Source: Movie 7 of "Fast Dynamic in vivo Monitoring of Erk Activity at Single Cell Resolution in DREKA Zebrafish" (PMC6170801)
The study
The authors made a transgenic zebrafish line, DREKA, that expresses a kinase translocation reporter for Erk (ERK-KTR-Clover) under the ubiquitin promoter, and use it to follow Erk activity in single cells of living embryos, including after wounding and drug treatment.

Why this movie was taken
It is the solvent control for two companion movies in which embryos were wounded in the presence of MEK1/2 inhibitors (trametinib or TAK-733). A DREKA embryo was put in 0.1% DMSO at 26 hpf for 3 h, embedded in agarose containing 0.1% DMSO, and locally wounded in the muscle with a laser. Green is mClover, the reporter: it sits mainly in the nucleus when Erk is inactive and in the cytoplasm, sparing the nucleus, when Erk is active. There is no separate nuclear marker. Single panel, confocal, 40x objective; the printed clock runs from 0 to about 18 min. Scale bar 25 µm. The delay between wounding and clock zero is not stated.

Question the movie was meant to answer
In solvent alone, does reporter localization in muscle cells change after a laser wound, and if so when and where?

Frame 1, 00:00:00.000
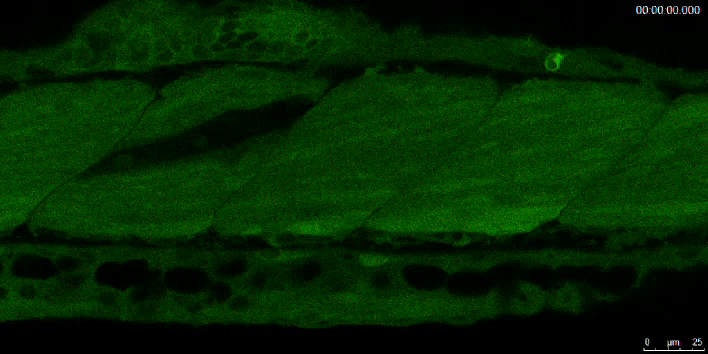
The trunk muscle of this zebrafish embryo, about 29 hpf, is divided into segments called myotomes. Elongated fibres run lengthwise through each one and anchor at the oblique boundaries between segments. (The body axis is not labelled; the edge facing the thick, many-celled surface tissue is called dorsal here, tentatively.) Every cell should carry the Erk reporter: active Erk phosphorylates it, favouring nuclear export, and when Erk falls, dephosphorylation lets it return to the nucleus. Known inputs such as growth factor receptors reach Erk through MEK1/2, the kinases blocked in the companion movies. Here only DMSO is present, so any wound response should be intact.

The damage already appears to be done. One myotome contains a fibre-shaped strip, about 15 µm across at its widest and reaching nearly from boundary to boundary, that is almost empty of reporter. Probably one or a few fibres were ruptured and leaked their soluble reporter, although bleaching by the laser could contribute. Two faint round profiles inside are probably remnant nuclei still holding some.

Intact fibres keep an even signal, with nuclei close to the cytoplasm in brightness; one faint shadow in the second segment away is the main exception. In the MEK-inhibited companions muscle nuclei are already brighter than cytoplasm at clock zero, so the evenness here may mean some Erk activity or export that has just begun. Because clock zero follows wounding by an unknown delay, this is not a true pre-wound baseline.

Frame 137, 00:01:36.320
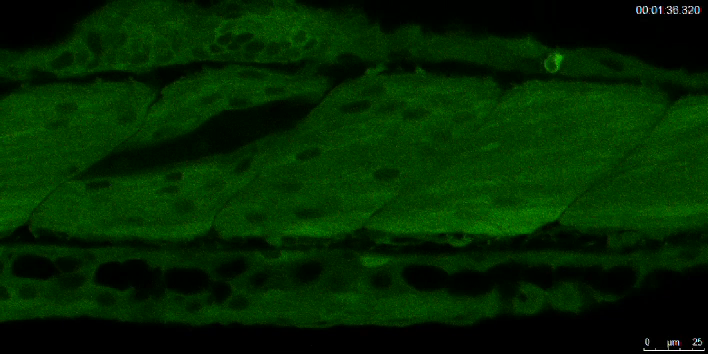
Muscle fibres around the wound are switching on Erk: their nuclei, indistinguishable from cytoplasm at clock zero, are losing reporter. The first of them, several beside the strip, begin to dim by about 30 s, shadows can be made out by 50 to 60 s, and by 1:36 many are clear ovals. They darken in place while segment boundaries stay put, which favours export over focal drift. Because export follows phosphorylation, Erk probably became active before the first shadows appeared.

The response is not confined to fibres touching the damage. Nuclei clear on both sides of the strip and across the boundaries in both adjacent myotomes, by about 30% of the cytoplasmic level in the wounded myotome and 20% in its neighbours, while nuclei in the next segment farther along have hardly changed. That gradient suggests a signal spreading from the wound, perhaps ATP or other factors released by ruptured fibres; in airway epithelium ATP can reach the Erk pathway by activating the EGF receptor [PMC3548788]. The movie does not identify the signal here.

The emptied strip stays sharply bounded but is already about a tenth larger, and its two remnant profiles have faded. Continued leakage explains the fading, though bleaching could contribute.

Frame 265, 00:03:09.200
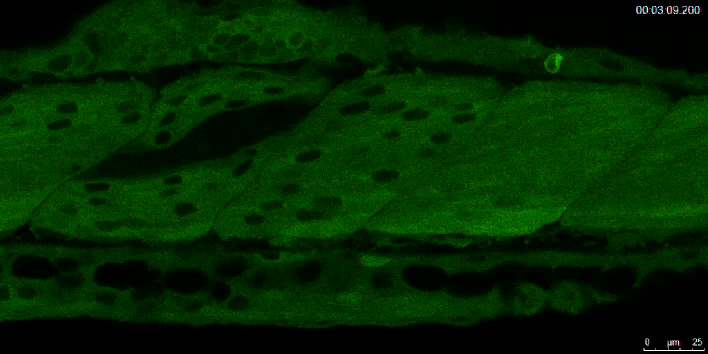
Erk activation is deepening and recruiting more nuclei on both sides of the wound. Faint ovals at 1:36 are now sharply reporter-poor, and others emerge where the cytoplasm had looked even. Nuclear reporter is down to a third to a half of the cytoplasmic level in the wounded and neighbouring myotomes. Most newcomers are recognisable by about 2:25 to 2:40; after that they mainly gain contrast, as expected if export continues after the kinase has switched on.

The response now fills much of the neighbouring myotome, with clear nuclei close to its far boundary, roughly 60 µm from the emptied strip. In the segment beyond, a few nuclei have started down too, having lost about a fifth of their reporter, so the signal is arriving there late or weakly.

Within the first three myotomes distance does not set the timing: nuclei reach half their loss at about two minutes whether near or far, and a small group right beside the strip clears later than some in the next myotome. Fibres probably differ in receptor input or export rate.

The damaged strip is not refilling; it is widening, to about 17 µm, as its dorsal edge bulges outward. Swelling of the ruptured fibres is the likeliest cause.

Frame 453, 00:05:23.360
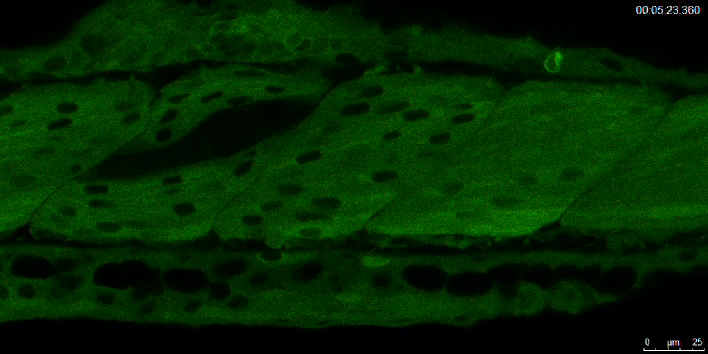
Erk activation has now reached the segment beyond the neighbouring myotome. Five or six nuclei there have lost reporter, the farthest roughly 130 µm from the emptied strip. Most pass the midpoint of their loss between about 3:00 and 4:00, well over a minute behind the fibres nearer the wound. They remain shallow, keeping about two thirds of the cytoplasmic level, which fits weaker or later Erk activity far from the wound. The last segment in view stays even.

The delay belongs to the segment rather than to distance within it: nuclei about 65 and 110 µm away fall almost together. Free ATP could probably diffuse this far in under a minute, so the delay may reflect slow Erk activation at low dose, or a slower or relayed signal.

Near the wound, most nuclei stay reporter-poor with little further change, so export and import are probably near balance and Erk remains active. The strip has not refilled and is wider still, about 18 to 19 µm. The rim of cytoplasm between it and one nucleus on its dorsal edge has become very thin and dim, so the neighbouring fibre is being squeezed or is itself losing reporter.

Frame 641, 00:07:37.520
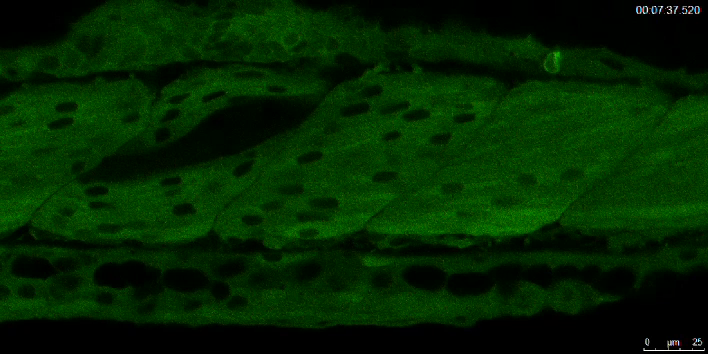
Erk signalling has moved from spreading to holding. Nuclei around the wound and through the neighbouring myotome remain clearly reporter-poor, and the average nuclear level hardly moves for over two minutes, so export still balances import and Erk activity probably persists in most fibres. Continued exclusion is not a direct reading of kinase activity, though: a recent fall would stay hidden until phosphatases act and reporter is re-imported.

The first exceptions are appearing. About a third of the responding nuclei regain a little reporter and almost none loses more; the clearest lie in the myotome across the wound's other boundary and near the far edge of the neighbouring one. Nuclei bordering the strip mostly do not join in. Erk may already be past its peak in some outlying fibres.

In the segment beyond, the nuclei stay visible but shallower than those near the wound, and the last segment in view is still even. Time alone has not erased the gradient, which favours a weaker signal with distance over mere late arrival.

The damaged strip has not refilled and has widened to nearly 20 µm. Along its dorsal edge, a nucleus that was distinct at 5:23 now merges with the emptied area. Spreading of the wound into that fibre, or loss of reporter from it, explains this at least as well as a focal shift.

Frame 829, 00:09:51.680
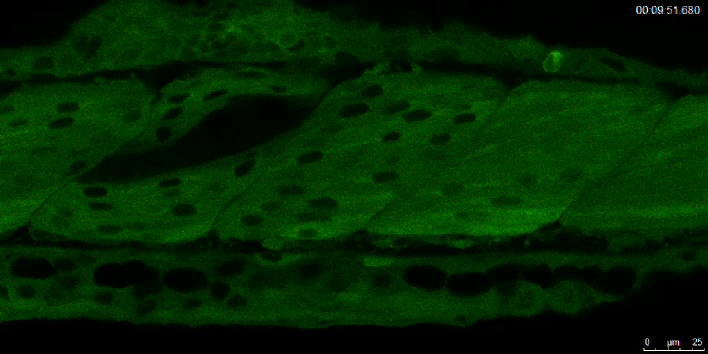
Erk signalling is still on around the wound but has begun to slacken away from it. Nuclei bordering the emptied strip stay clearly reporter-poor, some for about eight minutes, so receptor and MEK1/2 input probably keeps export ahead of import there. Farther out, in both neighbouring myotomes and the segment beyond, half of the responding nuclei regain a little reporter while only a few lose more. Nuclei passing out of focus would blur, yet the segment boundaries stay equally sharp, so slow re-import is the better reading.

Erk can limit itself in two ways. In other cells, feedback from active Erk desensitises Raf and other upstream steps [PMC4023404], which needs no new protein. Erk also induces its own phosphatases, but this needs transcription: in cultured glia and neurons DUSP6 first falls and recovers only after about an hour [PMC5767727]. Fast feedback, or a fading wound signal, therefore suits this early decline better than new phosphatase.

The last segment in view remains even, so the response has not visibly extended farther. The strip stays empty and keeps widening, now to about 21 µm. Nuclei on its dorsal side have shifted outward, as if neighbouring fibres were being pushed aside.

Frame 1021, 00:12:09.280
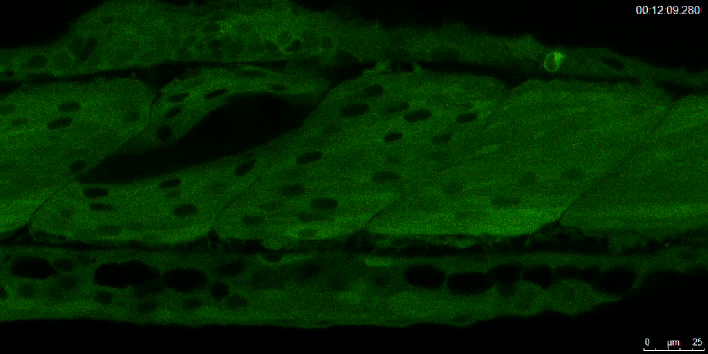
Erk signalling remains strong beside the wound while it continues to ease elsewhere. The two nuclei just ventral to the emptied strip and the group along its dorsal edge stay clearly reporter-poor, some now for over ten minutes, so import has not overtaken export there and MEK1/2 input probably still outweighs Erk-inactivating phosphatases.

In the myotomes on either side, many nuclei become shallower, including one near the far boundary of the neighbouring myotome, two or three ventral ones and the pair across the wound's other boundary. The change runs one way: nearly half of the responding nuclei regain reporter and almost none loses more. Segment boundaries keep their sharpness, so re-import after falling Erk activity is more likely than fibres leaving the optical plane, although some drift cannot be excluded.

Nuclei in the segment beyond are also fading back toward the cytoplasmic level, and the last segment stays even, so the response has stopped extending. The strip shows no refilling; it is about 22 µm wide and its interior is still dimming, as expected if the ruptured fibres have not resealed and retained reporter. Bleaching probably adds a little.

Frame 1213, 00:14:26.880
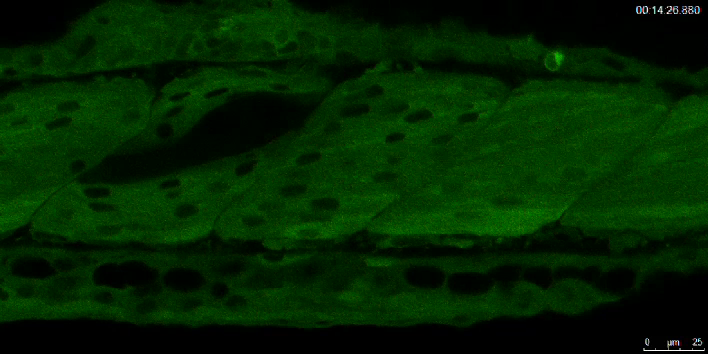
Erk signalling is partly subsiding in most muscle fibres while holding beside the wound. More than fourteen minutes into the recording, nuclei along the edges of the emptied strip still keep their reporter out, but well over half of all responding nuclei have regained some in the last two minutes. The pair in the myotome across the wound's other boundary, reporter-poor at about a third of the cytoplasmic level at 5:23, is now back to roughly half. With DMSO alone, MEK1/2 input near the damage therefore probably still offsets Erk-inactivating phosphatases, and farther away it no longer fully does.

A few nuclei go the other way. In the neighbouring myotome a faint oval near the boundary facing the wound and a small central nucleus become slightly clearer, and one at the strip's tip keeps deepening. Late recruitment is possible, as is a slight tilt of the tissue bringing them into the plane. They are too few to balance the general return, and the refilled nuclei keep edges as crisp as before, which argues against defocus.

Farther along, the responding nuclei have grown fainter; the last segment remains even. The strip is still empty and slightly wider, about 23 µm, so no repair is visible.

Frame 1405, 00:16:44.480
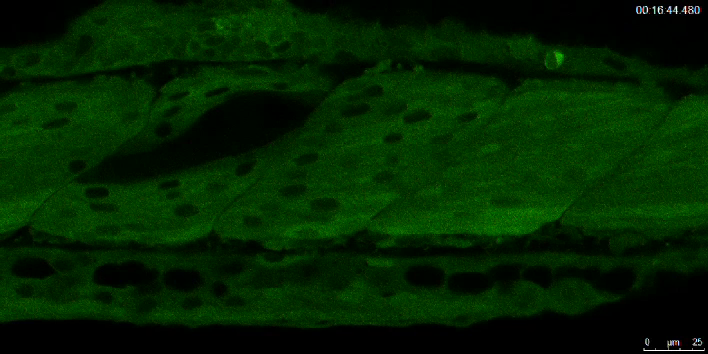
Nuclear reporter keeps creeping back in outlying fibres nearly 17 minutes into the recording, while Erk signalling beside the strip remains largely on. Nuclei touching the emptied strip are still near their lowest level, so export there still balances or exceeds import under continued MEK1/2 input. In the neighbouring myotome and the pair across the wound's other boundary, nuclei are shallower again; about half of all responders rose in this interval and very few fell. Erk activity has therefore probably declined there, but only partly, because most of these nuclei remain darker than their cytoplasm.

Nuclei in the segment beyond are now faint, and the last segment remains even. One small oval in the segment beyond is brighter than its surroundings. It was already bright at clock zero, nearly vanished around 5:30 and has since returned, the course expected of a nucleus that lost and regained reporter. Without a nuclear marker, a fibre feature moving through the plane is also possible.

The strip's edge bows outward as the empty area goes on enlarging, now about 24 µm across, and its interior does not refill. Ruptured fibres are probably still swelling, or their neighbours still giving way, so repair is not evident.

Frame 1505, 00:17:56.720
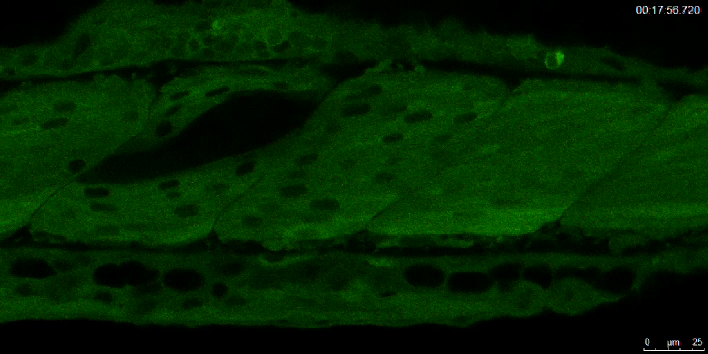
Erk signalling beside the wound lasts to the end of the recording, nearly 18 minutes in. Nuclei within about 12 µm of the strip still hold only about a third of the cytoplasmic reporter level. Over this last minute nuclear levels barely change anywhere.

Elsewhere the response has partly reversed since about 7:30. Nuclei farther out in the three responding myotomes have come back to roughly 55 to 65%, and those in the segment beyond to about 80%, where they are barely distinguishable. Bleaching would dim nucleus and cytoplasm together, yet nuclear signal rose while cytoplasmic signal fell, so reporter re-import, and probably lower Erk activity, is the likeliest cause. The small bright oval there keeps its place and contrast through this interval; it is possibly a nucleus, though its identity remains unproven. The last segment stays even. The strip is empty and about 60 to 80% larger in area than at clock zero.

In solvent alone, then, muscle nuclei lose reporter from within the first minute on the clock, almost together in the wounded and both adjacent myotomes. Weaker loss reaches the next segment by about three to four minutes. The loss then persists beside the wound and partly reverses away from it. Whether it requires MEK1/2 must come from the inhibitor movies.

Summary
The Erk reporter shuttles between nucleus and cytoplasm: active Erk phosphorylates it and favours export, while dephosphorylation allows return. At clock zero, one myotome already contains a fibre-shaped strip that has lost its reporter, probably one or a few ruptured fibres, and muscle nuclei around it are about as bright as their cytoplasm. Within the first minute, nuclei on both sides of the strip and in both adjacent myotomes start to lose reporter, and most reach half of their loss at about two minutes. Weaker loss follows in the segment beyond, at about three to four minutes and as far as roughly 130 µm from the wound, while the last segment stays even.

Loss is deepest at about five to eight minutes. Nuclei within about 12 µm of the strip then stay at about a third of the cytoplasmic level to the end. Farther out, reporter slowly returns: to roughly 55 to 65% in the responding myotomes and about 80% in the segment beyond. Erk activity probably persists beside the wound and declines away from it. The strip never refills; it widens from about 15 to 24 µm.

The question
Yes: reporter localization changes in solvent alone. Comparing 0:00 with 1:36 and 3:09 shows muscle nuclei losing reporter; comparing 7:37 with 16:44 shows the loss holding beside the strip and partly reversing elsewhere. It is strongest in the wounded and adjacent myotomes and weak in the next segment. Ovals appear in place while segment boundaries stay put and sharp, so focal drift cannot explain the whole response.

The movie answers this clearly for direction, approximate timing and place within the recording. It answers only partly for onset after injury, because the wounding delay is unknown and no pre-wound frame exists. It is one embryo without a nuclear marker. In the two MEK-inhibited companions, nuclei start bright and show no comparable exclusion over 15 minutes despite similar emptied strips, so together the movies support dependence on MEK1/2.

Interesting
First, persistence depends on distance more than onset does. Nuclei at the strip hold while outlying ones refill, and the paper's untreated wound movie at 54 hpf (Movie 3) shows the same pattern by 17 minutes. A wound signal lasting longest at its source, or feedback on a weaker input, could explain it. I am fairly confident of the pattern, less of the cause. A nuclear marker with z-stacks, and adding MEK inhibitor at eight minutes to measure the re-import rate, would test it.

Second, the emptied strip grows steadily by about 60 to 80% in area, and nuclei on both sides move apart by a micrometre or two. The ruptured fibres probably swell, but this does not account for all of the widening, and fibres at the margin may also lose reporter. A strip in one inhibitor movie enlarges too, so Erk activation is not needed. A membrane marker and a dye reporting membrane rupture would separate swelling from new rupture.

Third, in the thick surface tissue beside the wounded myotome, many nuclei are already reporter-poor at clock zero, unlike the muscle, whereas surface nuclei in the inhibitor movies are bright. These cells may have Erk active before the wound or respond faster; confidence is low because this tissue also shifts in focus. An unwounded DMSO control with cell-type markers would tell.

